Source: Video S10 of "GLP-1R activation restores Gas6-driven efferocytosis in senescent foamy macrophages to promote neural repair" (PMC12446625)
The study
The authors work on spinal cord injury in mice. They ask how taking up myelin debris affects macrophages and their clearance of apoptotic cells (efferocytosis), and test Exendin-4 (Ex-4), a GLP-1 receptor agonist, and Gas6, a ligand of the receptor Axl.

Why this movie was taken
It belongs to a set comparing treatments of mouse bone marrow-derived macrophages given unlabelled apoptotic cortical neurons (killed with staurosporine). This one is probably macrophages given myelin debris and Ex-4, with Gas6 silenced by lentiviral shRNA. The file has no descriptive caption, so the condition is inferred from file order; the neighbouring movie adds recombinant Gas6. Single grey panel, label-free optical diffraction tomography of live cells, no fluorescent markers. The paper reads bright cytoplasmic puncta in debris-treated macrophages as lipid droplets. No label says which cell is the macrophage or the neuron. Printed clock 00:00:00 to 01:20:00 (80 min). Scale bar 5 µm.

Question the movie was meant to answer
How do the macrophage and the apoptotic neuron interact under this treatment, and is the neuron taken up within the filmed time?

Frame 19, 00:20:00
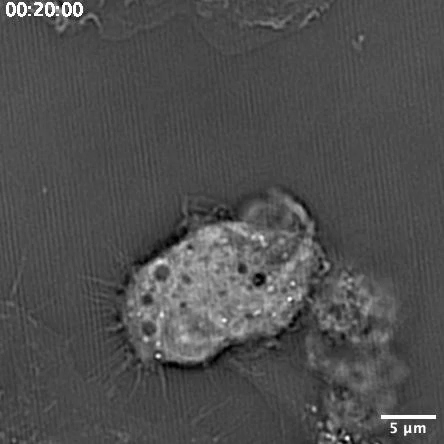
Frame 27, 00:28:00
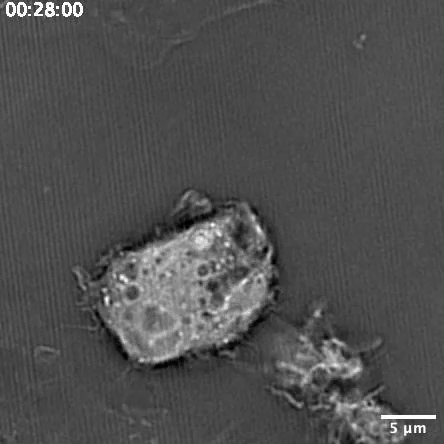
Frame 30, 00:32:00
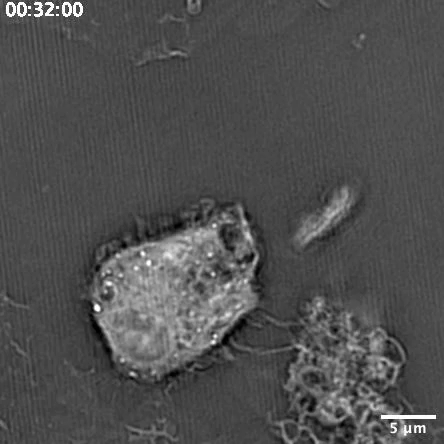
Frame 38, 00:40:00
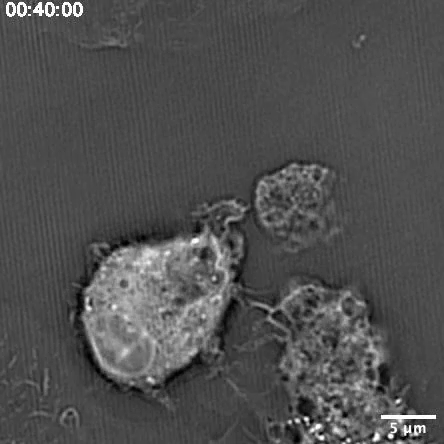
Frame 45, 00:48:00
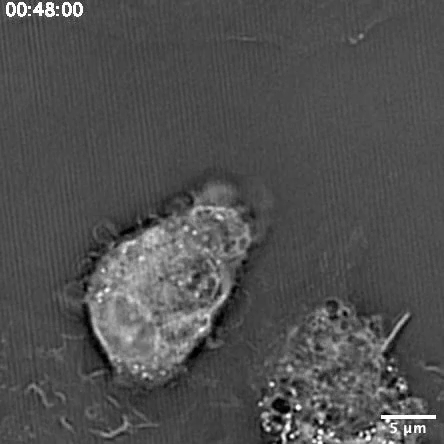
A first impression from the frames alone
The second target may be a thin tumbling disc rather than a rounded apoptotic cell. Seen: a blurred rod about 8 µm long and roughly 2 µm wide at 32 min; a round, granular, low-density face about 8 µm across in nearly the same place at 36-40 min; partly blurred streaks again at 44 min while the macrophage grips it. Inference: a flat disc turning from edge-on to face-on explains the equal lengths, the narrow rod and the low density. A spherical neuron would not look like a rod from any side. The target could then be a cell ghost, a flattened fragment or a detached membrane sheet. That would change what the second capture means, since a thin flexible sheet can be folded in with far less membrane than a cell. An object passing through the focal plane is the main alternative.

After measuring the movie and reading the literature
Debris gripped by a macrophage may be flattened
In one film, a pale body caught by a macrophage is preceded by a narrow rod in one image and then shows a broad grainy face in two, which hints at a flattened dead-cell fragment seen from two sides, but single optical slices four minutes apart cannot prove it is one object or that it is thin.

What the macrophage grips late in this film matters: a whole dying neuron and a collapsed membrane scrap are very different meals. The first reader proposed a thin, tumbling disc. The decisive tests, thickness from the volume and dry mass, cannot be run here, and the tumbling part came out against the claim.

This is one event in one of six movies. The file holds 21 distinct images about four minutes apart, giving one rod image, two face images and one blurred image. The rod at 32 min measures 6.5-7.4 by 2.0-2.5 µm. The granular face at 36 and 40 min measures about 7 by 8-9 µm at lower contrast; looser masks make it larger. Nothing lies there at 28 min.

The face at 36 and 40 min is clearly one body: its pattern correlates at 0.92 after a 4-5 degree turn. A free disc of this size should turn far more in four minutes (estimate), so it was resting or held. At 44 min a modest match, 0.61 against a best null of 0.55, puts it 4.4 µm away, turned about 50 degrees in the plane and partly out of focus. That is not a second edge-on view.

The crucial link, rod to face, is untested: the best match is at null level. Similar length and a 3 µm gap make one flattened body my preferred reading, at even odds. The main rival is a ruffle cut edge-on plus a separate body. Ribbons are common, but none of 42 other isolated elongated objects in 126 images was as long, thick and solid as the rod; those limits were set after seeing it. A thicker irregular body shifting through the slice also remains. Low face contrast does not prove thinness, because tomography blurs depth and lowers the apparent index of small objects (extension to flat bodies is inference).

The source paper changes the setting. Figure 4H prints this movie as debris plus Ex-4 with CONTROL virus and outlines the body at 40 min in the same series as the first neuron; the text reports engulfment within 40 min. The pixels suggest the neuron was covered by 28 min, with macrophage area up from about 95 to 137 µm², though it falls to 119-127 µm² later. So the outlined body is probably another object, by inference. Figures S4 and S6 only count engulfed cells.

Macrophages grabbing sheet-like apoptotic remnants is published, as is filopodial grasping. What is left is a plausible, unproven shape reading of one body.

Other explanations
Probabilities for shape, with the best explanation, sum to 100%.
1) Two objects, a ruffle or sheet cut edge-on and a separate granular body (about 27%). FOR: the neighbour shows rod-like edges at 12, 44 and 48 min, FWHM 0.4-0.9 µm; curled ribbons are common in all movies; no pattern link. AGAINST: none of the 42 other isolated elongated objects is as long, thick and solid.
2) One irregular, folded or blebbed body several micrometres thick, at changing depth (about 20%). FOR: focus clearly changes at 44 min; plane choice is unstated. AGAINST: rod length would match face diameter by chance. A sphere gives round cuts, so is excluded only if rod and face are one object.
3) Codec, repeat or reconstruction artefact (about 3%): the face pattern is reproducible.
SEPARATE question, identity: is the body the FIRST neuron still outside, as the paper's outlines imply (about 15%)? FOR: same outline series; macrophage in-plane area falls back to 119-127 µm² by 72-80 min, so area alone is not proof of uptake. AGAINST: the neuron is overlapped at 20-24 min and nothing remains outside at 28 min; macrophage area goes from 93-96 to 137 µm² by 28 min, and summed contrast from 767-786k to 917-1015k from 23 to 80 min (crude slice mask that includes overlap).

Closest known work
Nearest: PMC12528690 (opened, passages): apoptotic cells leave flat membrane sheets that round into ~2 µm vesicles; BMDMs grab strands and engulf vesicles. Same: sheet-like apoptotic remnant gripped by the same macrophage type. Differs: substrate-anchored. Left as new: only a possible 7-9 µm mobile flattened body, 1 event, unproven.
PMC12446625 (opened): same movie; body shown and treated as the apoptotic neuron; no shape reading.
PMC7262594 (opened): macrophages grasp and draw in debris with filopods; Drosophila, no target thickness.
PMC2850372 (opened): attachment depends on particle size and shape, including oblate ones; polystyrene up to 3 µm, 4 °C attachment only.
PMC6004010 (opened): in ODT, axial resolution (665 nm) is worse than lateral (172 nm), and small beads look elongated in depth with lowered index; different instrument.
PMC7948798 (abstract only, not opened): 3D imaging of macrophages internalising red cells.

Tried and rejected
Continuous tumbling: rejected for 36-40 min (4-5 degrees). Second edge-on view at 44 min: not supported (in-plane turn of about 50 degrees). Matching rod to face: null level. Origin of the body in the granular patch at 20-24 min: null level (0.49-0.51). Rod as a common ruffle: 0 of 42 other isolated elongated objects pass the rod's limits, but limits are post hoc. Stage drift from a background speck: inconclusive (0.3-0.5). Early masks merged body and macrophage and were replaced. Dry mass: not computable. Searches gave no title or abstract reporting a tumbling disc-like efferocytosis target.

